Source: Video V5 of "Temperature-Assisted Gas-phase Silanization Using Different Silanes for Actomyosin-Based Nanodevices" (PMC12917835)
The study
The authors coat glass and polymer surfaces with different silanes from the gas phase in a vacuum oven, and use in vitro motility assays to test how well each surface works with myosin motors and actin filaments.

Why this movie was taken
It shows filament tracking on glass coated with FOTCS, a fluorinated silane. There are no cells. Rabbit muscle heavy meromyosin, a myosin motor fragment, is adsorbed on the surface in a flow cell with ATP at 22 °C. Grey-white threads are actin filaments labelled with rhodamine-phalloidin; the motors are not labelled. Single panel, epifluorescence, 100x objective. Coloured numbered circles and lines are manual tracks of chosen filaments, drawn with the ImageJ plugin MTrackJ; they are not fluorescence. The methods give 5 frames/s over 40 s, but this file has 100 frames, so its timing is uncertain. No scale bar or clock.

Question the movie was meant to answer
Do actin filaments move on this coated surface, and if so, along what paths and how fast?

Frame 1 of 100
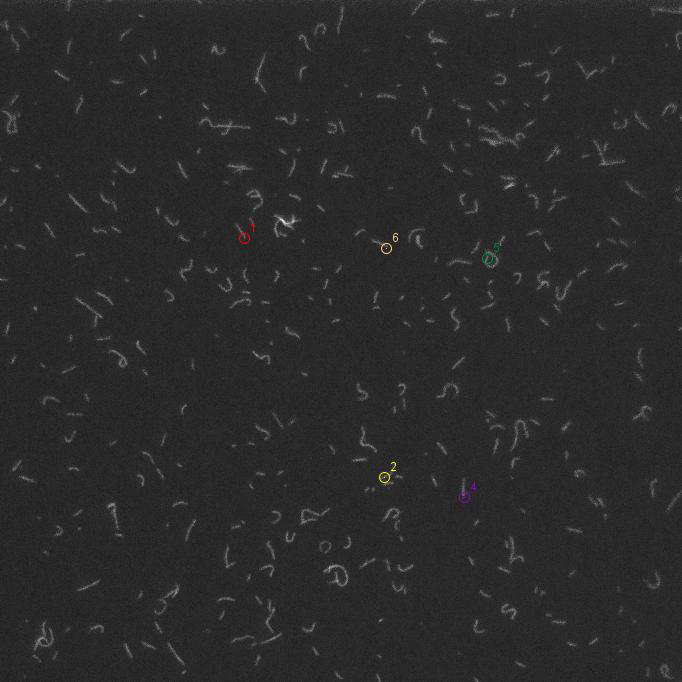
This is a stripped-down muscle motor: heavy meromyosin, the two-headed myosin fragment without most of its tail, adsorbed to FOTCS-coated glass, with phalloidin-stabilised actin lying on top. In working assays each head binds actin, makes a power stroke as it releases phosphate and ADP, and lets go when it binds fresh ATP. Because the motors are anchored and walk toward actin's barbed end, the filament slides with its pointed end leading. Motility therefore depends on how the coating holds the motors: heads left free can drive actin, while inactive or badly oriented heads can bind it without cycling and act as tethers.

The surface has already captured actin, since many separate filaments across the field lie sharply in focus along much of their length. Most are short and straight or gently bent, but some form hooks, and the one at track 5 is curled into a ring. Actin is stiff over roughly ten micrometres, so such tight bends are probably held by several motors, perhaps after a leading tip swerved or met a pinning point. One frame cannot distinguish gliding from static binding. The five numbered filaments, marked near one end where the filament is resolved, will test that.

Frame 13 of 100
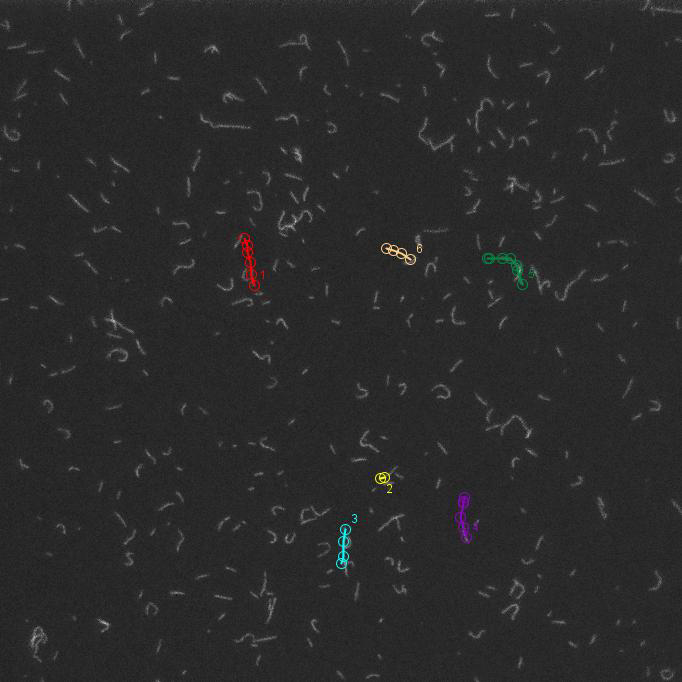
The motors are cycling: FOTCS-bound myosin heads carry some actin filaments across the glass while other filaments stay tethered. Filament 1 glides on a nearly straight course for about three times its own length. Filament 4 hardly advances at first, then glides on, and ring-shaped filament 5 leaves its starting site after a short delay and curves as it travels. Filament 3, newly followed, also starts slowly and then glides straight. Directed travel like this favours ATP-driven sliding over diffusion. The delays probably mean that non-cycling heads held the filament until they let go or were pulled off.

Filament 2 barely shifts, and several unnumbered filaments keep the same place and shape. Others are held in place but still driven: the arched filament in the middle of the field keeps one end fixed while its free part folds into an S and then a hook, as expected if active heads push against a pinned point. Productive and rigor-like or damaged heads therefore probably coexist on this coating. Filament 6 glides briefly and then stops midway; actin stays visible at the end of its path, so it probably stalled rather than detached.

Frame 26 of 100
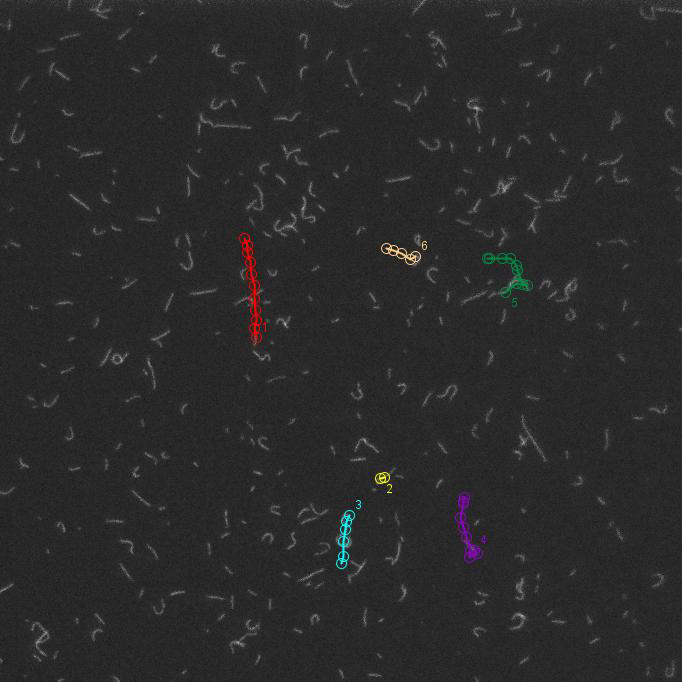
The motors keep filament 1 gliding while most of the other followed filaments are caught, and two of these curl up where they stop. Filament 1 travels almost straight, covering about as much distance as in the previous interval, so working heads probably hand it on without much drag. Filament 3 advances a little, then only creeps. Filament 4 glides until its tracked end stops and jitters, and its body bends into a small hook round that spot, as expected if it met a tether. Filament 5 stalls and curls into a ring, which then opens as the filament slides out almost back the way it came. Myosin does not reverse on actin, so its leading tip probably swung round the tether; a short filament crosses just there, so some mix-up remains possible.

To the right of centre, a long arched filament slides through its own bend, one arm shortening as the other lengthens, and ends up straight. Motors along its length probably held its rear to the path its tip had taken. The pinned filament in the middle of the field straightens, folds tightly and reopens into the arch it began with, one end fixed throughout, so it may be beating rather than merely trapped. Filament 6's body swings to the other side of its stopped end, which shows it still held, while filament 2 stays put.

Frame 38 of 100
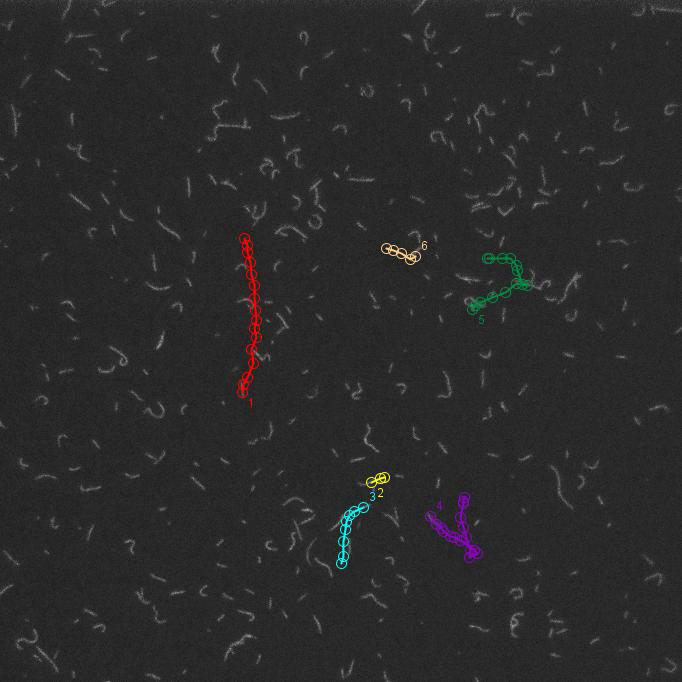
The motors now show tethering as often temporary, with held filaments released and sent off in new directions. Filament 4 leaves the spot where its end was jittering and glides back at a sharp angle to its earlier course, quickly at first, then hesitates, then runs on. Its leading tip probably pivoted about the tether until other heads caught it, a second reversal like that of filament 5. Filament 2, almost still until now, makes one short shift and stops again, as if a holding head let go before another caught it; by the end its tip is edging forward once more.

Filament 5 glides straight from its turn, then stalls, and again its body gathers into a small loop beside the stopped end. Filament 3 creeps on and bends sideways toward filament 2. Filament 1 slides past the end of a curled, stationary filament with only a slight turn and no loss of pace, so crossing other actin need not stop a filament.

The long filament right of centre slides along its own axis and curves. The pinned filament in mid-field opens from its arch through an S into an upright hook, the same order of shapes as before, which supports continued motor pushing against a fixed point. Track 6 adds nothing.

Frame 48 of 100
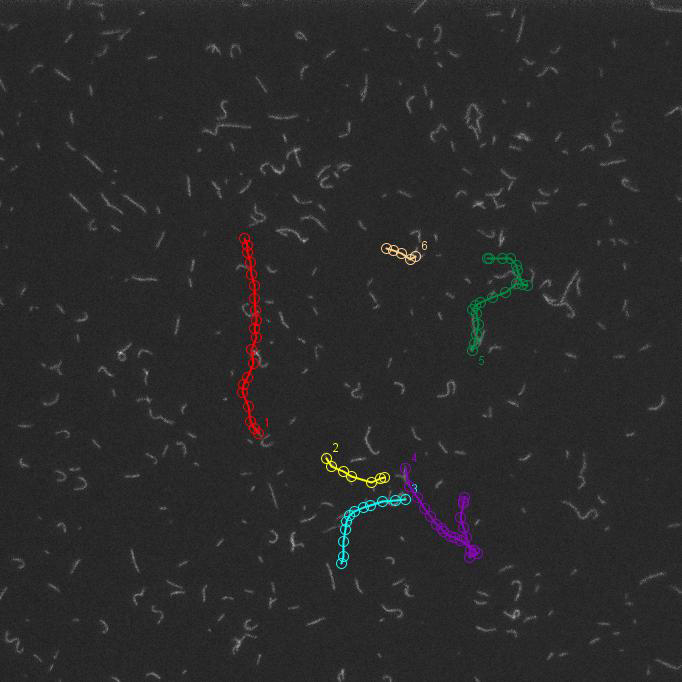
The motors now move all five filaments still being followed, including filament 2, which barely moved for over a third of the movie. It slides out from its old site and glides along a gentle curve at about the pace of filament 1. Its long hold was therefore a reversible tether, not permanent damage to the filament; probably a non-cycling head let go or was pulled off, and working heads took over.

Filament 3, after creeping and turning, now advances steadily almost in a straight line, then stops close to filament 4's path. Filament 4 runs on at a similar pace and, as its tip passes the end of a short stationary filament, bends onto a steeper course. Contact may have deflected it, or it may simply have been caught by differently placed heads. Filament 5 ends its stall with a sharp turn: its tip slides out first on a new heading and the loop behind it is drawn straight, which shows directly that a held filament can leave tip-first in a new direction. Filament 1 bends gently and keeps its pace.

The pinned filament in mid-field folds and then returns to an arch, completing a second round of about twenty frames without leaving its site. Such repeated beating fits motors driving actin against one lasting tether; simulations of pinned gliding filaments give the same behaviour (PMC12056559). Track 6 adds nothing.

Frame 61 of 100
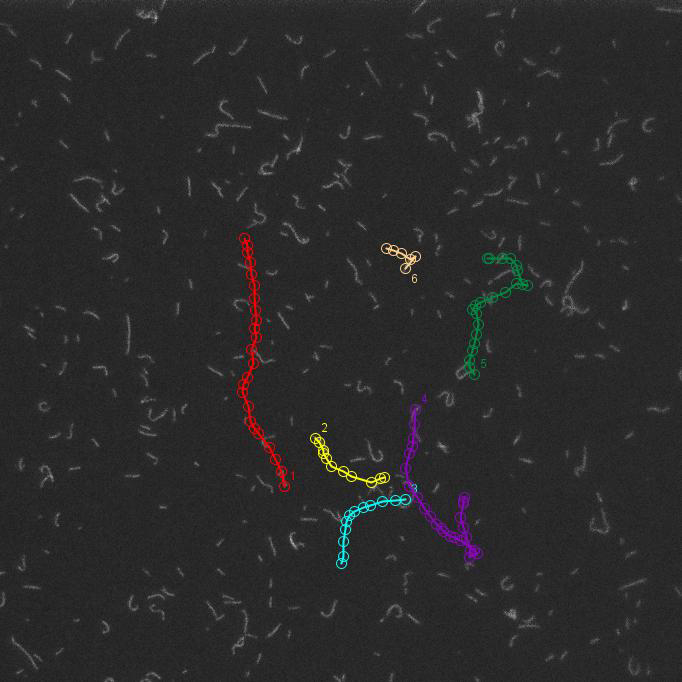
The motors keep driving most tracked filaments, but filament 5 shows how they can jam one. It glides down a nearly straight path, then its marked end stops while the rest of the filament leaves that path and gathers into a tight U beside it. Probably a non-cycling head caught the leading end while working heads kept pushing the rear forward, buckling the filament; a leading tip that turned sharply back could look similar. Just below, the pinned mid-field filament goes through its beat again, from S to upright hook to fold, fitting the same push against a tether.

Filament 6 makes one short shift in a new direction, then stops, so its hold is broken only briefly. Filament 1 keeps gliding at its steady pace with a gentle bend, filament 4 curves slightly and runs on, and filament 2 creeps in small steps along its arc. Filament 3 gets no farther than the place where it met filament 4's path; actin curls into a small arc beside its marked end, so it has probably stalled there with its body still being pushed.

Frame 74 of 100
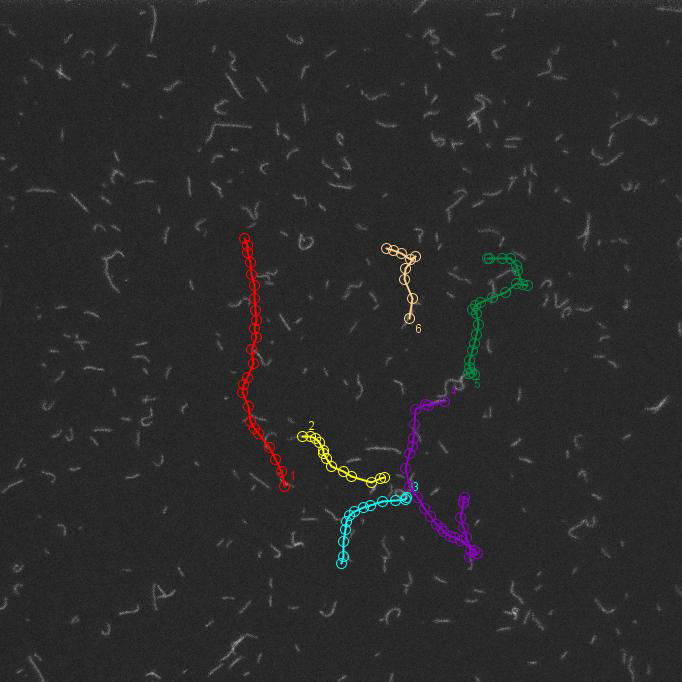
The motors free filament 6 while filaments 1, 3 and 5 are held. Filament 6 begins with a slight shift, then glides on through the second half of the interval, passing over a short stationary filament in its way, about as expected if a tether let go and working heads took over. Filament 1, the steadiest runner, stops at last: its end stays put while its body swings round it, so it has been caught and is still driven rather than lost from the surface. Filament 3's end only jitters in place. Filament 4 turns sharply and advances in small steps toward filament 5, with a faster step at the end. Filament 2 creeps on along its bend.

Filament 5's U opens, and its free part meets and tangles with the pinned mid-field filament just below; the two then partly open into a wavy chain, probably because heads keep driving slack actin against tethers. Farther right, a cluster of overlapping filaments comes apart into a ring, several short pieces and a long straight filament that glides away. These had come together as separate filaments earlier, so this looks like disentangling, not breakage.

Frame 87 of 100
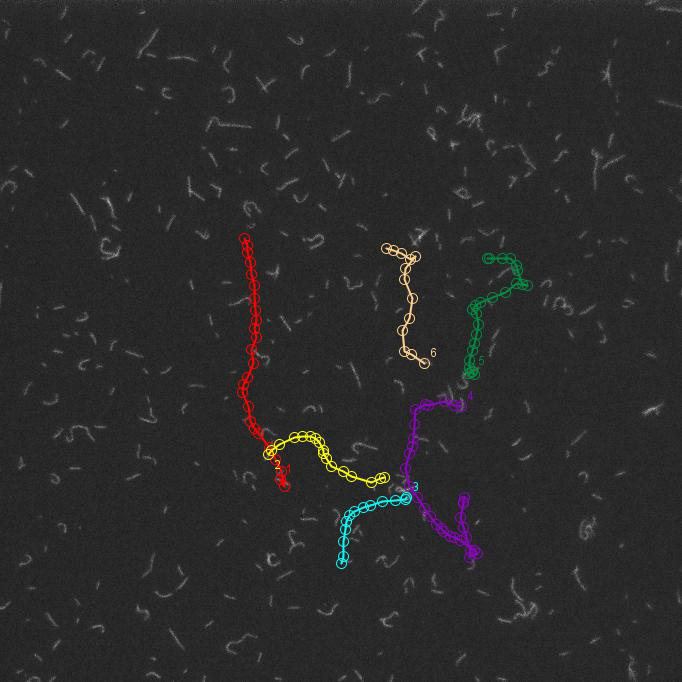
The motors again run and arrest filaments side by side, but over this interval arrests predominate among the tracked set. Filament 6, freed last time, glides on, turns sharply, pauses, then takes another step before stopping. Its tether was therefore reversible, though it seems to keep meeting new ones. Filament 2 makes its quickest advance for some time, then its tracked end halts on filament 1's old path. Actin leaves no track behind, so a local non-cycling head is a likelier cause than the crossing itself.

Filament 4 slows and stops beside the tangle near filament 5, where heads or the slack actin itself could be blocking it; its body curls at the stopped end and then straightens to point toward filament 5. Filament 5's end still only jitters while its free part touches the pinned mid-field filament again and parts from it, so heads there are still pushing. Filament 1 stays where it was caught and makes only small shifts, and actin coils tightly beside filament 3's stalled end.

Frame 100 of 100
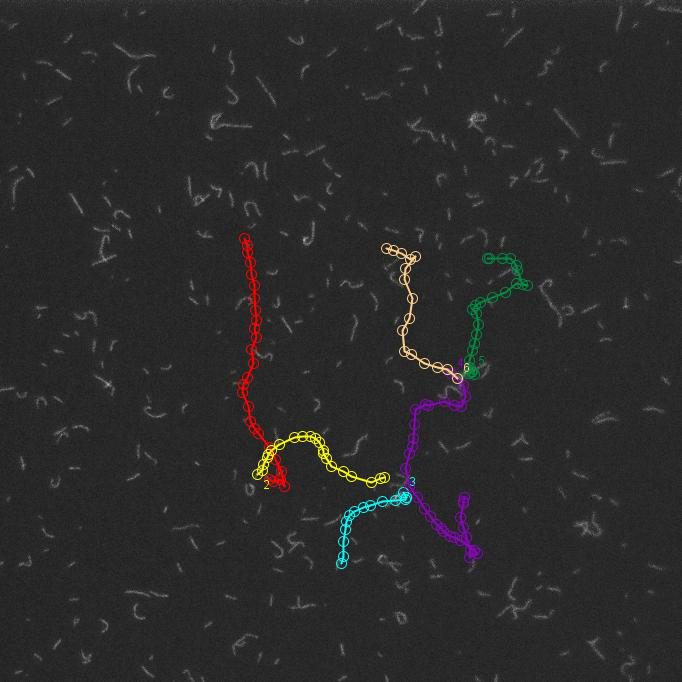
The motors restart filaments 2 and 4 and drive 6 on, so at least two of the arrests in the last note were temporary. Filament 4, stalled beside the tangle, leaves on the heading its body had already taken and slides past it toward the end of filament 5. Filament 6 creeps at first, then runs quickly into the same site and stops there. Three tracks now end close together, probably because tethering heads or slack actin hinder passage, though chance convergence is possible. Filament 2 swings onto a new heading and creeps on in short steps, as if its tip pivoted about its last tether.

Filaments 3 and 5 only jitter. Filament 1's end shifts slightly sideways, so it remains weakly held rather than immobile. The pinned mid-field filament folds and reopens into an arch, still beating on the same fixed end.

Overall, FOTCS-bound myosin does propel actin, but in runs broken by arrests and sharp turns. Filaments mostly run at similar paces once moving, so what separates them is mainly how long they are held. That suggests cycling heads mixed with tethering ones; inactive protein in the motor preparation itself could contribute. Without a scale or sure timing, absolute speed stays open.

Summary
Anchored heavy meromyosin heads use ATP to slide actin over the FOTCS-coated glass. Filament motion probably reflects a contest between cycling heads that drive it and non-cycling ones that hold it. Times are frame numbers, because the frame rate is uncertain.

By frame 13, filaments 1, 3 and 4 are gliding and ring-shaped filament 5 has left its site, while filament 2 is held. Filament 1 runs at a nearly steady pace until about frame 60, almost straight at first, and is then caught, its body swinging about the stopped end. Filaments 4 and 5 curl up where they stall before frame 26 and leave at sharp angles. Filament 2 glides from about frame 37; filament 3 turns, runs and stops near frame 47, with actin curling beside its end. By frame 61, filament 5's leading end is caught and the rest buckles into a U. Filament 6, long stalled, runs from about frame 63. Arrests predominate among tracked filaments by frame 87. By frame 100, filaments 2, 4 and 6 have moved again, 3 and 5 only jitter, and 1 shifts slightly. Some untracked filaments never leave their sites.

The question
The movie answers this partly. Actin clearly moves on FOTCS-bound myosin: filament 1 travels about sixteen times its own length by frame 60, which diffusion would not readily explain. Paths range from nearly straight (filament 1, frames 1–26) to gently curved (filament 2) and sharply turned (filament 4, frames 26–48; filament 6, frames 74–100), with frequent stalls.

Speed is answered only in relative terms. Filament 1 covers about 0.6–0.7% of the field width per frame, roughly a quarter to a third of its own length, in every interval to frame 60. Free runs of filaments 2, 3, 4 and 5 are mostly similar, up to about 1%. Differences in net progress therefore come mainly from time spent held. Absolute speed needs a scale and true timing.

Six chosen filaments cannot give the motile fraction. Away from the tracks, about half of the area covered by actin is still covered twelve frames later, and about a third after thirty-five, against 6–7% by chance. That includes pinned filaments that flex, so it is not a count of dead filaments. The share hardly changes through the movie, so motility does not fail across the field.

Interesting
First, holds seem to be of two kinds. Filaments 2 and 6 escape, but a straight filament in the upper left keeps its place throughout. Several tethers on one filament, or irreversible heads, could explain this. I am confident of the difference, not its cause. Blocking dead heads with unlabelled actin should free such filaments if dead heads are responsible; it raised the motile fraction in other work, as did affinity purification, though the latter often slowed sliding on silanized surfaces (PMC6494787).

Second, sharp turns often follow stalls. Filaments 4 and 5 curl round the stopped end before leaving, and around frames 39–44 filament 5's tip leads out on a new heading while a loop is drawn straight behind it. I am fairly confident that tips pivot about tethers. Labelled filament ends at several motor densities would test it.

Third, a pinned filament in mid-field beats: its arch recurs near frames 1, 27 and 48 through the same order of shapes, until filament 5 tangles with it. Simulations produce such beating from one pinned point, when nearby stalled motors briefly clamp the filament; a second defect is the older explanation (PMC12056559). The cycle is clear, its cause is not. Counting beats at different ATP and motor densities would help. Despite this bending, I saw no clear breakage; the cluster on the right that comes apart by frame 74 had formed from separate filaments.

